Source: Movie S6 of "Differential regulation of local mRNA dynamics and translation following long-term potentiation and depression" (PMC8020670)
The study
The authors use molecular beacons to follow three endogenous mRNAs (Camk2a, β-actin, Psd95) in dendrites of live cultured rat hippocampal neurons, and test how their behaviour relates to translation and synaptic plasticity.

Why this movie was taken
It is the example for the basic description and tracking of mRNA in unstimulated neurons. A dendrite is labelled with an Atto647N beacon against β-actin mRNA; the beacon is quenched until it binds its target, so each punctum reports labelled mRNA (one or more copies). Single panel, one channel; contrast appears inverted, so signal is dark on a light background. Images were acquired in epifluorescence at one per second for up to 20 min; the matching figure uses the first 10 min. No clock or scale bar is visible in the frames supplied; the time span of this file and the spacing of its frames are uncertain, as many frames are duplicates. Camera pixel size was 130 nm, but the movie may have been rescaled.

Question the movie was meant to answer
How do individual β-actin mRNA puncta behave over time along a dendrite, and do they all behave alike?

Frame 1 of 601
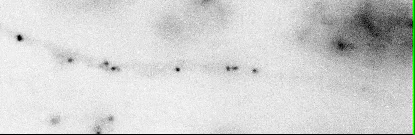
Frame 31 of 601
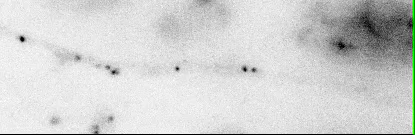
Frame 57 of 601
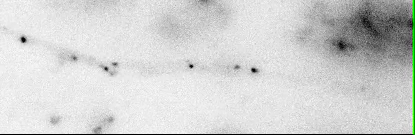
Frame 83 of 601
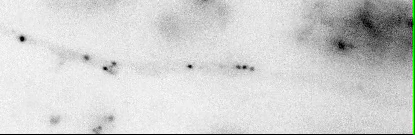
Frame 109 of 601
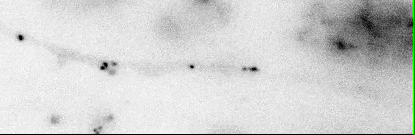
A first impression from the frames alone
The whole ordered set of β-actin mRNPs shifts toward the visible far end, even without using particle identities. Seen: rank the puncta along the shaft, counting the faint companion as one. No on-shaft punctum is seen entering at the strong end, and the leader leaves at the far end. Every rank is then farther toward the far end in frame 601 than in frame 1, despite large reversals on the way. The rank comparison does not depend on resolving crossings, which limited the earlier bias claim. The off-shaft puncta, the neighbouring cell material and the faint side lobe stay in place, so stage drift is unlikely. Inference: motor engagement is biased in this dendrite at rest, or a slow common advection acts on mRNPs only. The soma's side is unknown, so the sign cannot be called anterograde or retrograde. Particles on one shaft may not be independent.

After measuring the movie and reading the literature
MRNA spots shift outward in one dendrite
In one nerve-cell branch the bright spots of β-actin mRNA, taken in order, all end up farther from the cell body after ten minutes, mainly because four of nine made long moves outward; the paper's own figure already shows this, and none of seven other branches measured in three other cells shows a clear outward shift.

The tests that would settle the cause, motor inhibition, co-imaged organelles and many β-actin dendrites, cannot be run here. What follows describes one dendrite.

β-actin mRNA travels in dendrites by pausing, running and often turning back. The first reader noticed that, ignoring identities, every rank of puncta ended farther along. For the bright puncta this is correct, 9 of 9 ranks with one exited. Off-shaft landmarks moved about 1 px, mostly the other way, against a mean shift of 62 px. No punctum was seen entering at the strong end.

'The whole ordered set' is too strong. Four of nine tracks supply about 90% of the shift and two have no net movement; overtaking raises the other ranks. At least two dim puncta on the far shaft, missed in the stills, crept inward for much of the movie.

A common flow would push neighbours together. Instead, displacements were uncorrelated, and in 70% of 30-frame bins bright puncta moved in opposite directions. That fits independent motor runs, which is inference. Independent sign flips of track segments give all ranks up in about 2% of draws and so large a mean almost never; flipping the dendrite as a unit gives all ranks up in 5-13%. The authors chose this dendrite as their example.

Does it recur? In seven dendrites of three other cells with the soma in view, none has an outward excess whose interval excludes zero at any tracker setting. Only two of these carry β-actin. Three lean inward at one setting, not at the widest. A tracking-free measure makes this dendrite an outlier, +0.20 against -0.10 to +0.04. That speaks against plain chance, so I keep 20% for a real bias of this dendrite and lower my main reading to 70%.

The source paper already plots the result. Fig. 2B is the kymograph of these ten minutes with an anterograde arrow, which also gives the direction the first reader could not call: away from the soma. The text reports a slight anterograde bias, for β-actin 0.23 against 0.22, and the β-actin controls in Fig. 4 lean the same way by eye. Other work finds no preference for β-actin in dendrites, and modest bias for Arc and an Rgs4 reporter.

The verdict: a real outward excess in one displayed dendrite, visible in the published figure and not repeated in the other movies. Bias held briefly by single dendrites stays possible and untested.

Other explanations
1. Real anterograde bias of this dendrite or its state. For: block-flip null, outlier in the cross-correlation measure. Against: N = 1 selected dendrite; dim far puncta drift inward; two of nine bright puncta have no net shift. About 20%.
2. General β-actin anterograde bias. For: the paper's means lean anterograde, 0.23 against 0.22, and by eye the β-actin controls in Fig. 4A and C also lean that way. Against: too small for this movie; absent in both S2 dendrites; no preference in two other studies. About 5%.
3. Slow common advection of mRNPs. Against: no correlation, opposite simultaneous motion. About 2%.
4. Unseen entry from the strong end. Against: no trace at x 2-14 px; very dim puncta not excluded. About 2%.
5. Stage drift or neurite movement. Against: landmarks move about 1 px, mostly the other way. About 1%.

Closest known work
Nearest: PMC8020670 (source, opened): plots this very shift and reports a slight mean anterograde bias; nothing is left as new beyond the rank count and per-dendrite comparison.
PMC10946522 (opened at passages): β-actin mRNPs in dendrites have no directional preference; Arc has 54% anterograde runs. Same cargo, run statistics and not net shift in one dendrite.
PMC5783941 (opened at passages): neuronal mRNPs alternate runs and rests, either direction with equal probability and no memory.
PMC6639396 (opened at passages): Rgs4 3'UTR reporter with 58.8% anterograde granules, needing Staufen2 and activity; a different RNA.
PMC9804286 (opened at passages): axonal against dendritic β-actin mRNA; less close.
PMC3718819 (found in search, not opened).

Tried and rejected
First kymograph used a misplaced shaft path; redone in a check. First drift run failed on a library argument; redone in a check. The high-gain view of the left edge hid the faint satellite and was not used. My first tracker lost fast runs and gave one S1 dendrite +0.21 to +0.35; with wider linking it falls to -0.02, so that lead was dropped. The tracker still fragments tracks in crowded shafts, so it cannot exclude a small bias, but it finds the S6 excess even at 4 s sampling. A rank test could not be run in S1-S3, where puncta are too crowded and enter from the soma. Literature search for dendrite-level shared bias found nothing matching.

